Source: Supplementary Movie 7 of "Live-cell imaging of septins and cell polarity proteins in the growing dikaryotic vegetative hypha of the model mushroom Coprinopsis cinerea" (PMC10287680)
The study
The authors tag septins, cell polarity proteins, F-actin and nuclear proteins with fluorescent proteins and film living dikaryotic vegetative hyphae (two nuclei per cell). These hyphae grow at the tip, branch, and form clamp cells, side outgrowths linked to paired nuclear division.

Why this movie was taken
To follow the kinase CcCla4, whose yeast relative has been implicated in septin organization, together with a septin. Dikaryon Dik#15 expresses EGFP-tagged CcCla4 (green; the title card writes EGFP-CcCla4, the text CcCla4-EGFP) and mCherry-CcCdc12, a septin (red), alongside the native proteins. No drug or mutant comparison is described. After a title card there is a single merged two-colour view, from a spinning-disk microscope, of hyphae under a coverslip on an agarose pad. Yellow arrowheads mark where a clamp cell emerges; a white arrowhead marks where a hyphal tip burrowed into the agarose. One image every 20 s for 3 h, shown at 20 frames/s. Scale bar 10 µm.

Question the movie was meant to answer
Where are CcCla4 and CcCdc12 in growing hyphae, and does either distribution change over time?

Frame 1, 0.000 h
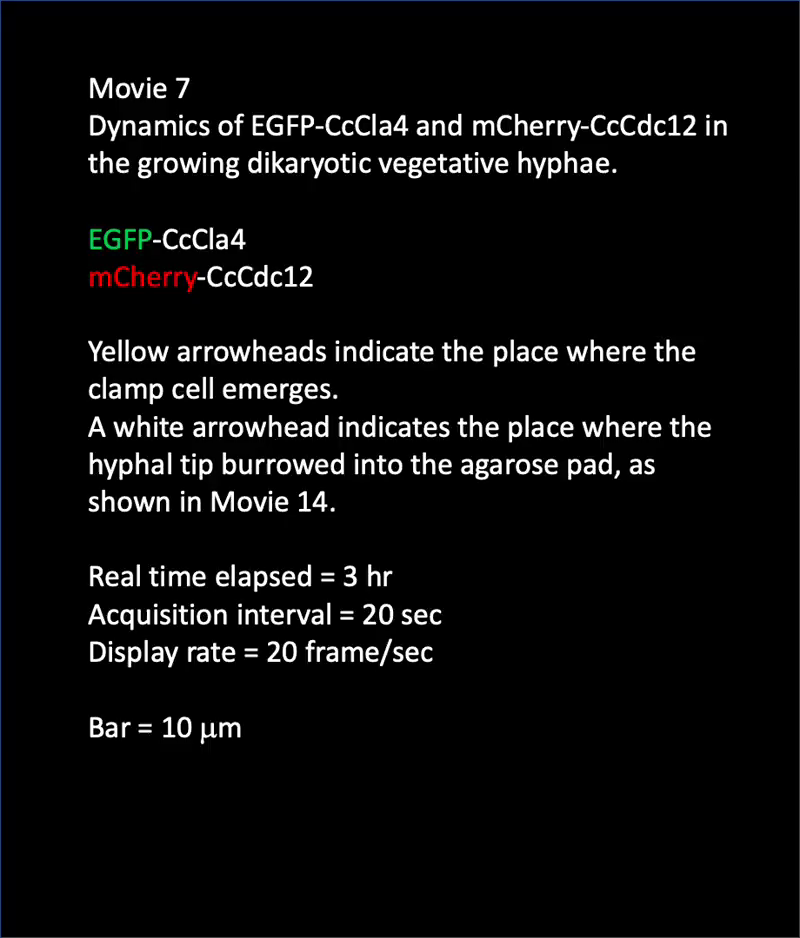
The system is the dikaryotic vegetative hypha of *Coprinopsis cinerea*, a walled tube whose cells each carry two nuclei, one from each mating partner. Such a hypha extends only at its apex, where secretory vesicles deliver membrane and wall-building enzymes. Before the tip cell divides, it normally grows a backward-curving clamp cell from its flank. The paired nuclei divide, septa close off the clamp and the main axis, and the clamp fuses with the subapical cell to restore its second nucleus.

Two proteins are followed here. CcCdc12 is a septin, a GTP-binding protein that in other fungi co-assembles with partner septins into membrane-associated filaments, rings and collars. CcCla4 is a PAK-family kinase; in yeast, Cla4 acts downstream of Cdc42 and helps organize septins at the bud neck. If that link holds here, the kinase would probably gather at growing tips and emerging clamps, near or slightly ahead of the septin. Co-localization alone would not prove regulation, and untagged native copies of both proteins are also present.

No hypha is visible yet: this frame is the title card, so the state of the cells and both proteins is still unknown. The card does announce clamp emergence and a tip burrowing into the agarose.

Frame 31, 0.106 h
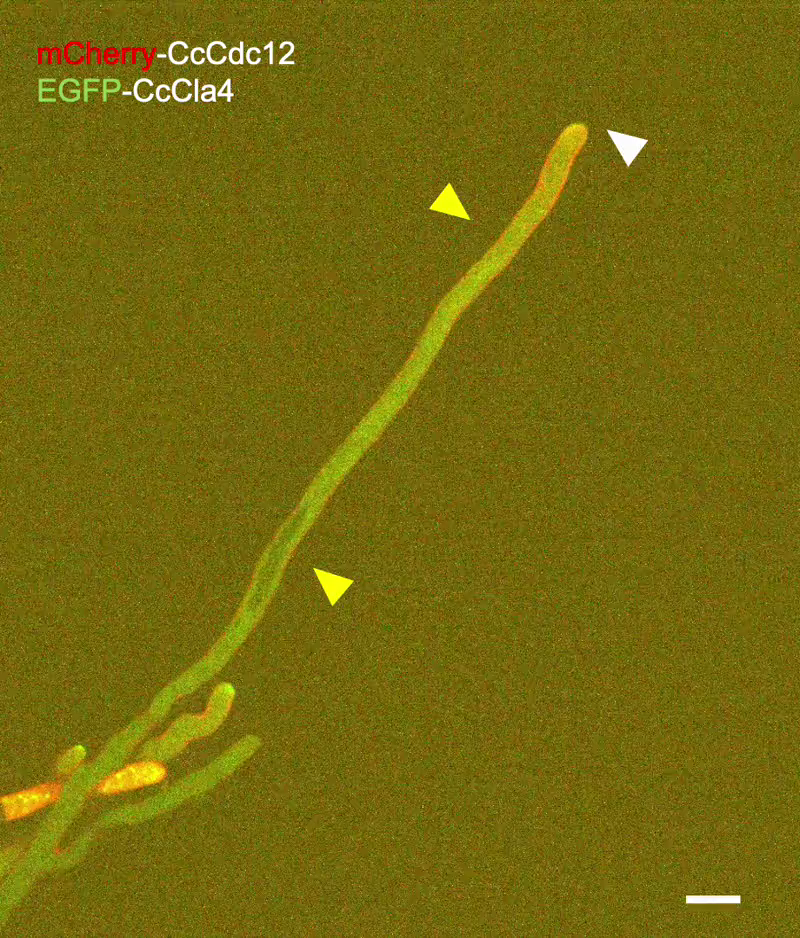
The dikaryon is seen for the first time, as a long leading hypha with shorter branches behind it. CcCla4 is polarized in some tips: it forms a compact cap at the apex of two short branches, as expected if the kinase is recruited to sites of active growth, probably through Cdc42. Elsewhere it is diffuse in the cytoplasm. CcCdc12 lines the cortex, most clearly in the distal part of the leading hypha, consistent with septin assembly on the membrane behind the apex. Kinase and septin therefore overlap only partly.

The leading tip lies beside the burrowing mark but has only a weak CcCla4 cap, so it may be growing slowly or lie slightly out of focus. Neither clamp site shows an outgrowth yet. Near the rear site the cytoplasm contains elongated signal-poor regions, perhaps vacuoles or nuclei. Two short segments are bright in both channels, possibly stressed or autofluorescent cells. Growth cannot be judged from this single view.

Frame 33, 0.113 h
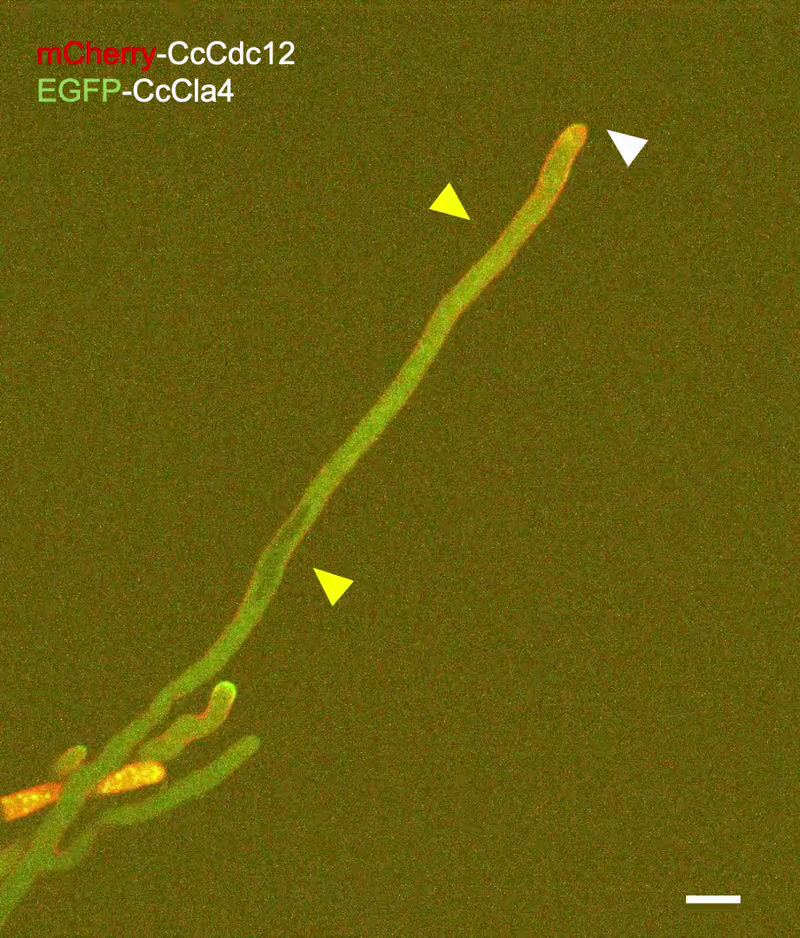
The hyphae hold their polarity, with no measurable growth or clear redistribution of either protein over this roughly 25 s interval. On the kinked branch CcCla4 still lines the apical dome. It is about 8% brighter above background, but the cytoplasm of the leading hypha brightens by about 7% too, so this is not evidence of new recruitment. The cap on the small neighbouring branch looks weaker; the first image is much noisier and has a brighter background, so this could be noise, focus or a brief exchange between membrane and cytoplasm. One step cannot separate these.

CcCdc12 is easier to see along the cortex of the leading hypha for the same imaging reason, so new septin assembly need not be involved. At the leading tip, septin signal follows the flanks almost to the apex, with no comparable CcCla4 cap. The kinked branch behind it has the reverse pattern, with kinase at its dome and septin along its sides. Kinase-rich and septin-rich membrane are therefore largely separate zones at both tips. Neither clamp site has begun to bulge.

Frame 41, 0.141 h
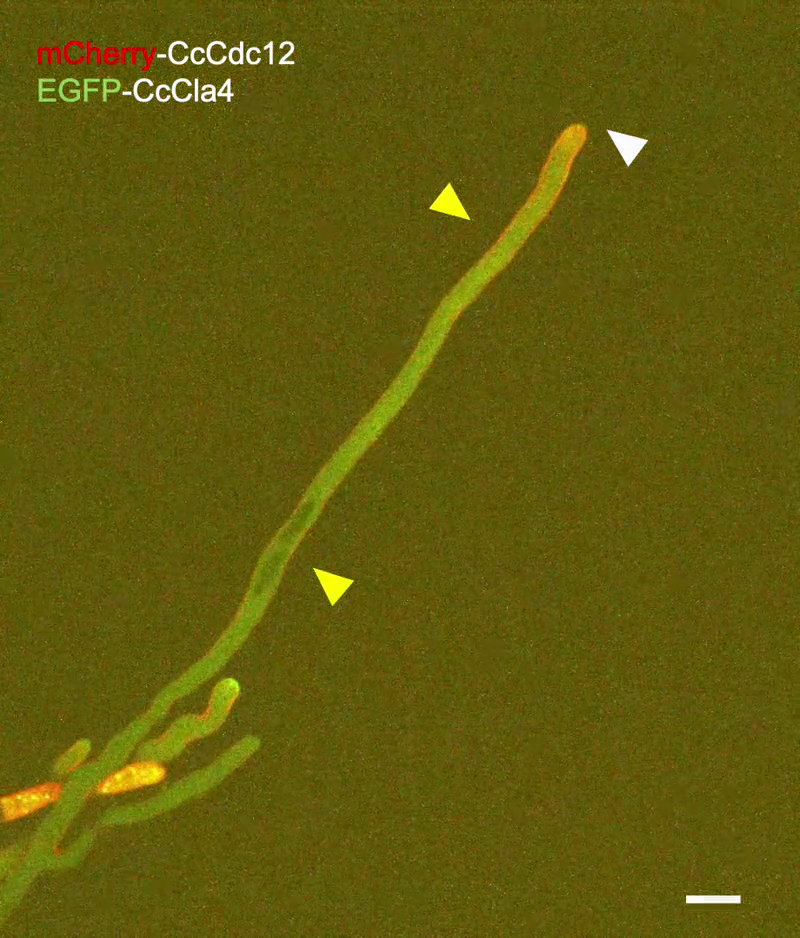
Two short branches are now extending, and they are the ones whose tips carry CcCla4. The kinked branch and the small branch near it have each advanced by roughly 1 µm in 100 s. By contrast, the leading tip and the longer lower branch, which lack a clear kinase cap, have not measurably advanced. This association fits CcCla4 marking active growth zones, although it does not show that the kinase drives growth, and the leading tip could be moving in depth toward the agarose.

On the kinked branch, CcCla4 stays at the advancing dome while its crescent contracts and shifts slightly, so the cap is persistent but dynamic. CcCdc12 remains behind it, most clearly along the inner side of the bend, where septins may favour the curved membrane.

At the rear clamp site, two elongated regions that exclude both proteins are more distinct. They could be the paired nuclei, but vacuoles remain possible. No clamp has emerged.

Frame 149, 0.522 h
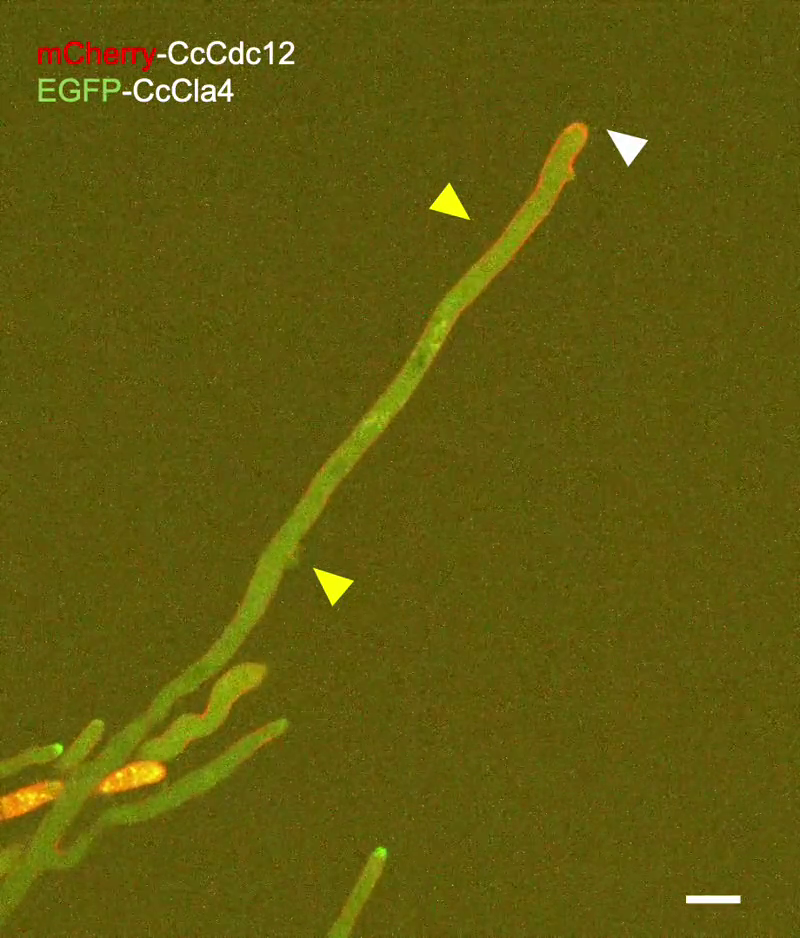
The leading hypha begins a clamp at the rear site, and its paired nuclei probably divide there. CcCla4 concentrates on a still-flat patch of flank from about 0.155 h and sits at the tip of a small bulge by 0.33 h, while CcCdc12, already on that flank, strengthens at the bulge's base. CcCla4 therefore probably marks a new polarity site before wall expansion. It fades by 0.45 h, leaving a stubby outgrowth.

The two excluded regions flanking the site vanish together at about 0.39 h, just before the kinase fades. From about 0.49 h small excluded spots reappear away from the clamp: two run tipward, the front one covering about 15 µm in 2 min, and one runs rearward. In a histone-marked dikaryon (Supplementary Movie 10) daughter nuclei scatter from the clamp in the same way, and another nuclear marker is lost from the nuclei during division. These regions are therefore probably nuclei that briefly stopped excluding cytoplasmic protein in mitosis, although this strain has no nuclear marker.

The leading apex has not advanced; a small outgrowth forms just behind it, also beginning with a CcCla4 spot, perhaps a branch replacing the stalled tip.

Elsewhere, the kinked branch loses its cap and slows in this plane, and the lower branch gains one temporarily as it starts extending. Two newly arrived hyphae with bright caps grow about 1 µm/min, strengthening the link between CcCla4 and fast growth.

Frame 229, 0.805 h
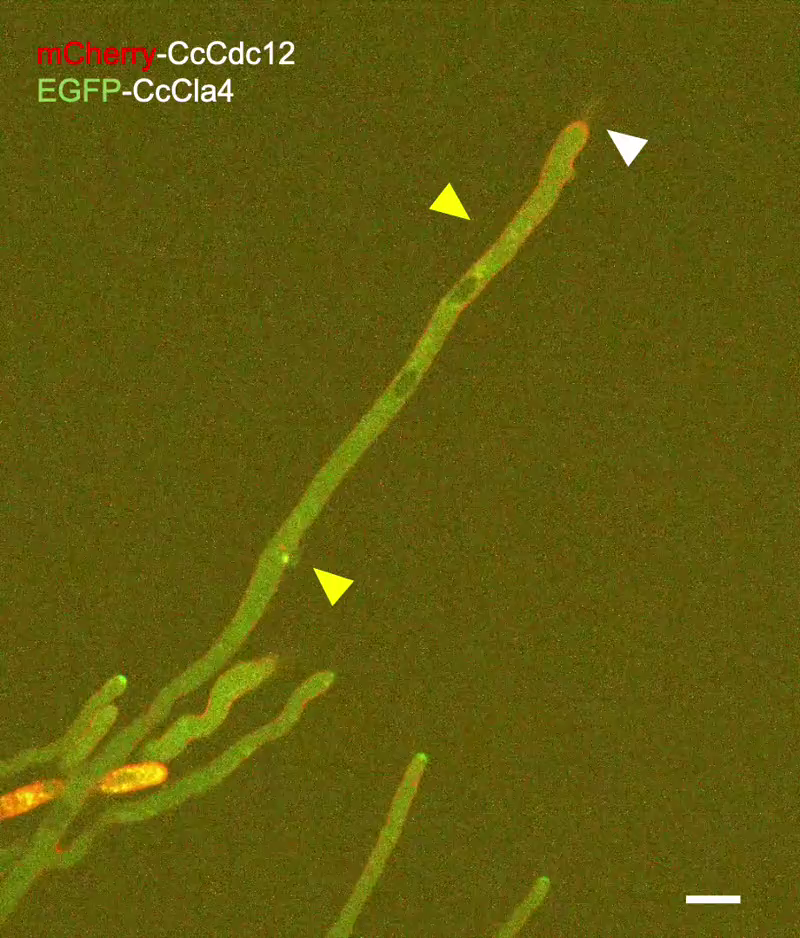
The leading hypha is completing cell division at the rear clamp. The two tipward excluded regions, probably daughter nuclei, finish their fast run by about 0.565 h, having covered some 14 and 9 µm since 0.522 h, then drift slowly tipward about 21 µm apart.

CcCdc12 leaves its even cortical pattern and builds the septum: two spots on opposite walls by 0.57-0.59 h become a transverse line by 0.62-0.65 h, which narrows to a spot by about 0.76 h, as a closing septal ring would. A second CcCdc12 arm forms along the clamp side from about 0.66 h. CcCla4 returns here from 0.65 h, as a streak that contracts to a focus. The septal septin thus appears slightly before the kinase. CcCla4 avoids the transverse ring but shares the clamp-side arm with CcCdc12, perhaps where a septum cuts off the clamp or where the clamp meets the subapical cell. Fusion itself is not resolved.

A faint extension emerges beyond the leading apex from about 0.7 h, probably tip growth into the agarose, out of focus; a bright-field view of what appears to be the same hypha (Supplementary Movie 13) shows the tube continuing there. The small outgrowth behind it has stalled, weakening my replacement-branch idea. CcCla4-capped hyphae elsewhere still advance about 1 µm/min.

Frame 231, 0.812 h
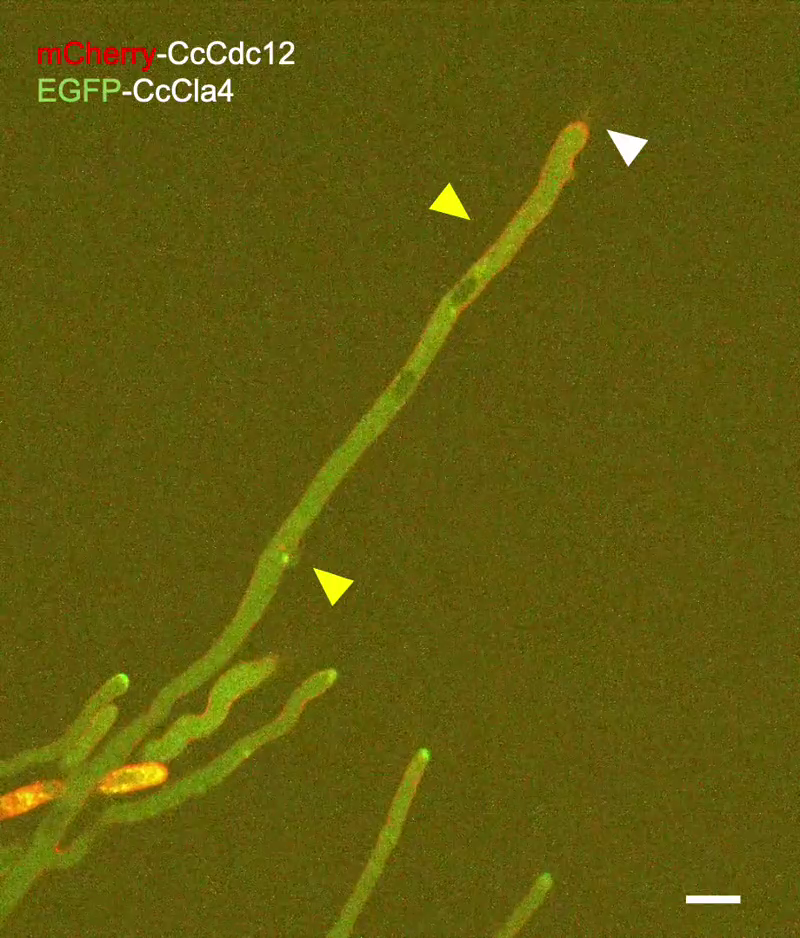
The hyphae continue polarized tip growth, with little reorganization over this roughly 25 s step. The two free-growing hyphae away from the main cluster each advance by about half a micrometre, in keeping with their earlier rate, and carry CcCla4 at the very apex as they move. The kinase cap therefore travels with the growing dome, probably renewed by continual recruitment from the cytoplasm. CcCla4 is also slightly clearer at the tip of the lower branch, which edges forward, but this could be fluctuation or focus.

At the rear clamp, CcCdc12 now forms two spots. One is the fading remnant of the transverse septal ring and carries no CcCla4; the other, on the clamp side, coincides with the CcCla4 focus, which keeps its brightness. Kinase and septin thus overlap at the clamp-side structure but not at the main septum, suggesting that the two closing sites are built or regulated differently. The excluded regions, probably nuclei, barely move, and the forward clamp site remains flat without a CcCla4 patch.

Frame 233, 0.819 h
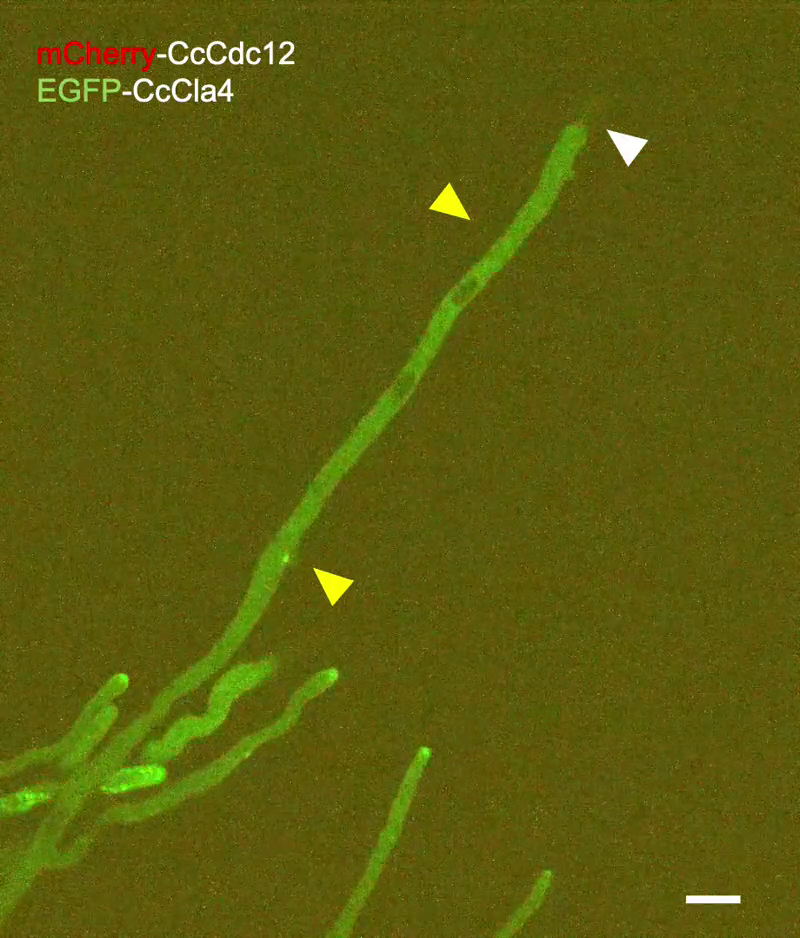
The hyphae keep growing with their CcCla4 polarity intact, and there is no sign that the septin system has collapsed. CcCdc12 signal drops out of every hypha at once, along with the bright presumed stressed segments. Separate cells would not lose septin together within one time step while growth continues, so the mCherry image almost certainly failed here, and CcCdc12 cannot be judged.

What remains is essentially CcCla4 alone. The kinase still caps the two free-growing hyphae, which each advance by a little over half a micrometre, and its focus persists at the rear clamp, so that focus is not spillover from the septin signal. The two oval regions still exclude CcCla4, consistent with nuclei. The apparently stronger cytoplasmic signal probably reflects the missing septin channel rather than kinase release from membranes. The faint extension beyond the leading apex also persists, perhaps slightly longer, in keeping with growth into the agarose.

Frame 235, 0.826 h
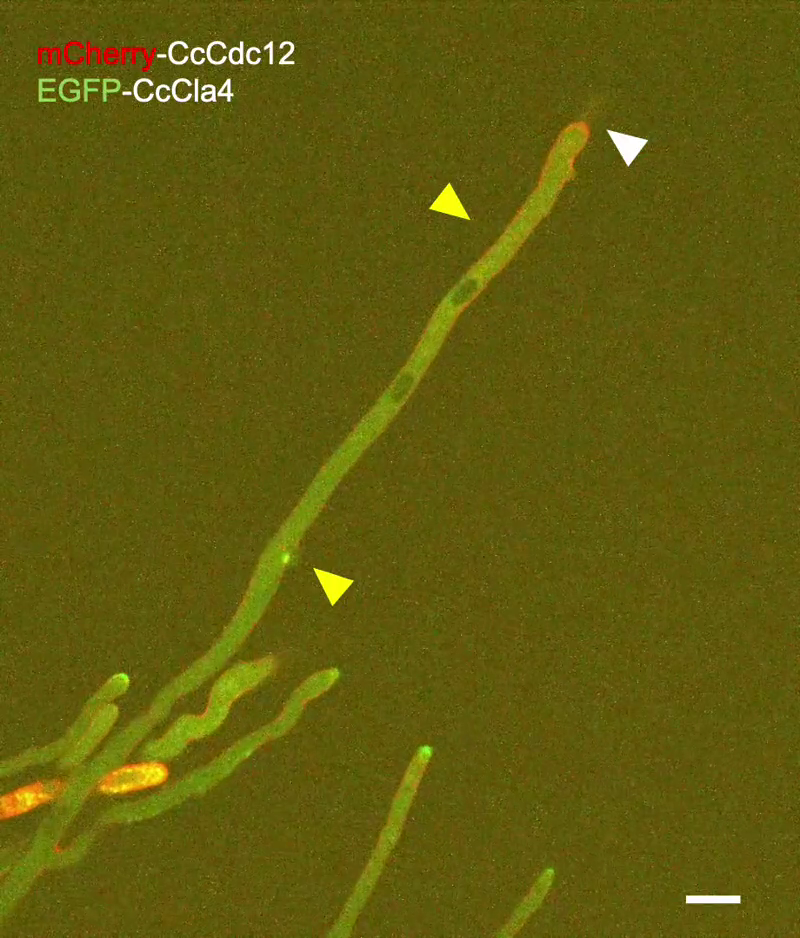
CcCdc12 is back on the cortex in its earlier arrangement, confirming that the previous loss was a failed mCherry image and not septin disassembly. Septin again lines the distal flanks of the leading hypha and wraps around its visible apex, where no CcCla4 cap is present. It also marks the inner bend of the kinked branch and the crotch where a branch leaves its parent near the base. These inward-curved sites fit the preference for curved membrane suggested earlier, as septins at branch bases do in other filamentous fungi [PMC12173370].

CcCla4 still caps the two free-growing hyphae, which creep forward slightly, so polarity continued throughout. At the rear clamp both septin spots are back: the remnant of the transverse ring is now faint, as expected if the main septum is nearly closed, while the clamp-side spot remains bright and coincides with the CcCla4 focus. The two oval regions exclude both proteins and have hardly moved, still consistent with nuclei. The forward clamp site remains flat.

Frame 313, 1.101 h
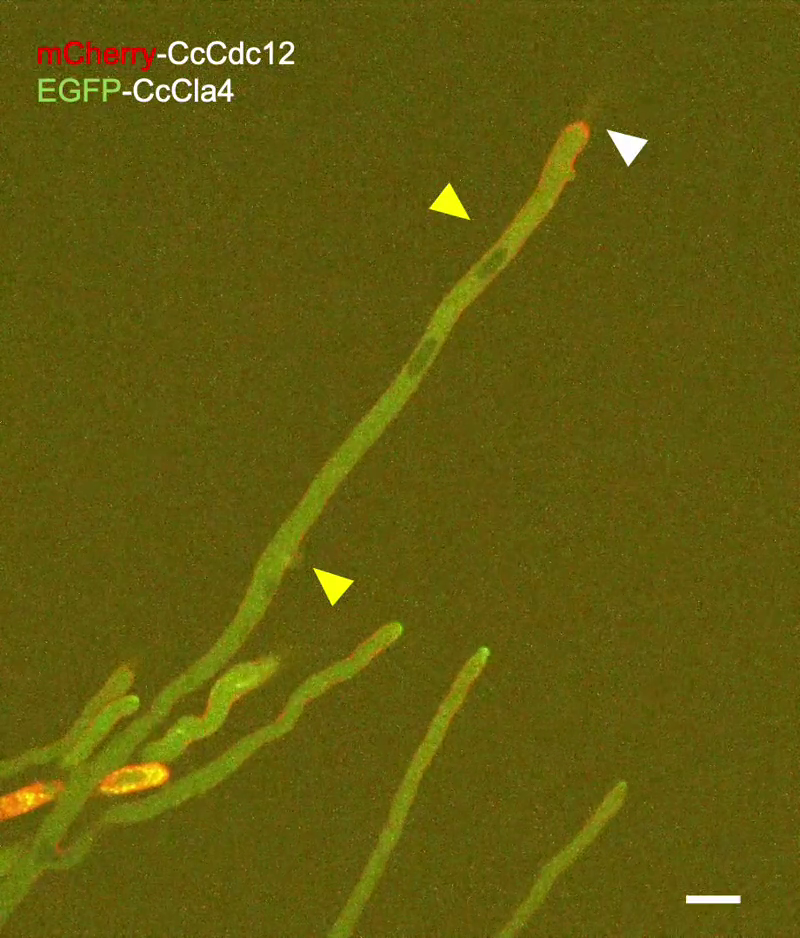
The rear clamp loses its division machinery. The last of the transverse CcCdc12 ring is nearly gone by about 0.85 h, whereas the CcCla4 focus and the septin sharing it last until about 0.99 h, fade together and are gone by about 1.05 h. The main septum therefore seems to close first, and the clamp-side site later; kinase and septin probably leave it once septation or clamp fusion is complete, though fusion is still not resolved.

The two oval regions, probably the paired nuclei, move about 7 µm tipward and keep roughly 22 µm between them, so their transport is coordinated. Because the visible apex stays put, this suggests the tip is still growing within the agarose and the nuclei are following it. The front one is now about 7 µm behind the forward clamp site, which remains flat without a CcCla4 patch.

Both free-growing hyphae advance about 20 µm (1.25 µm/min) with CcCla4 at the apex and CcCdc12 on the flanks. The lower branch now grows steadily with its own cap, reaching about 0.85 µm/min. Of the paired short branches, the longer loses its visible cap and its sharp outline stops advancing, but bright-field (Supplementary Movie 13) shows that it keeps extending while leaving the focal plane, so this is not a clear case of cap loss with arrest. Its neighbour gains a cap and extends.

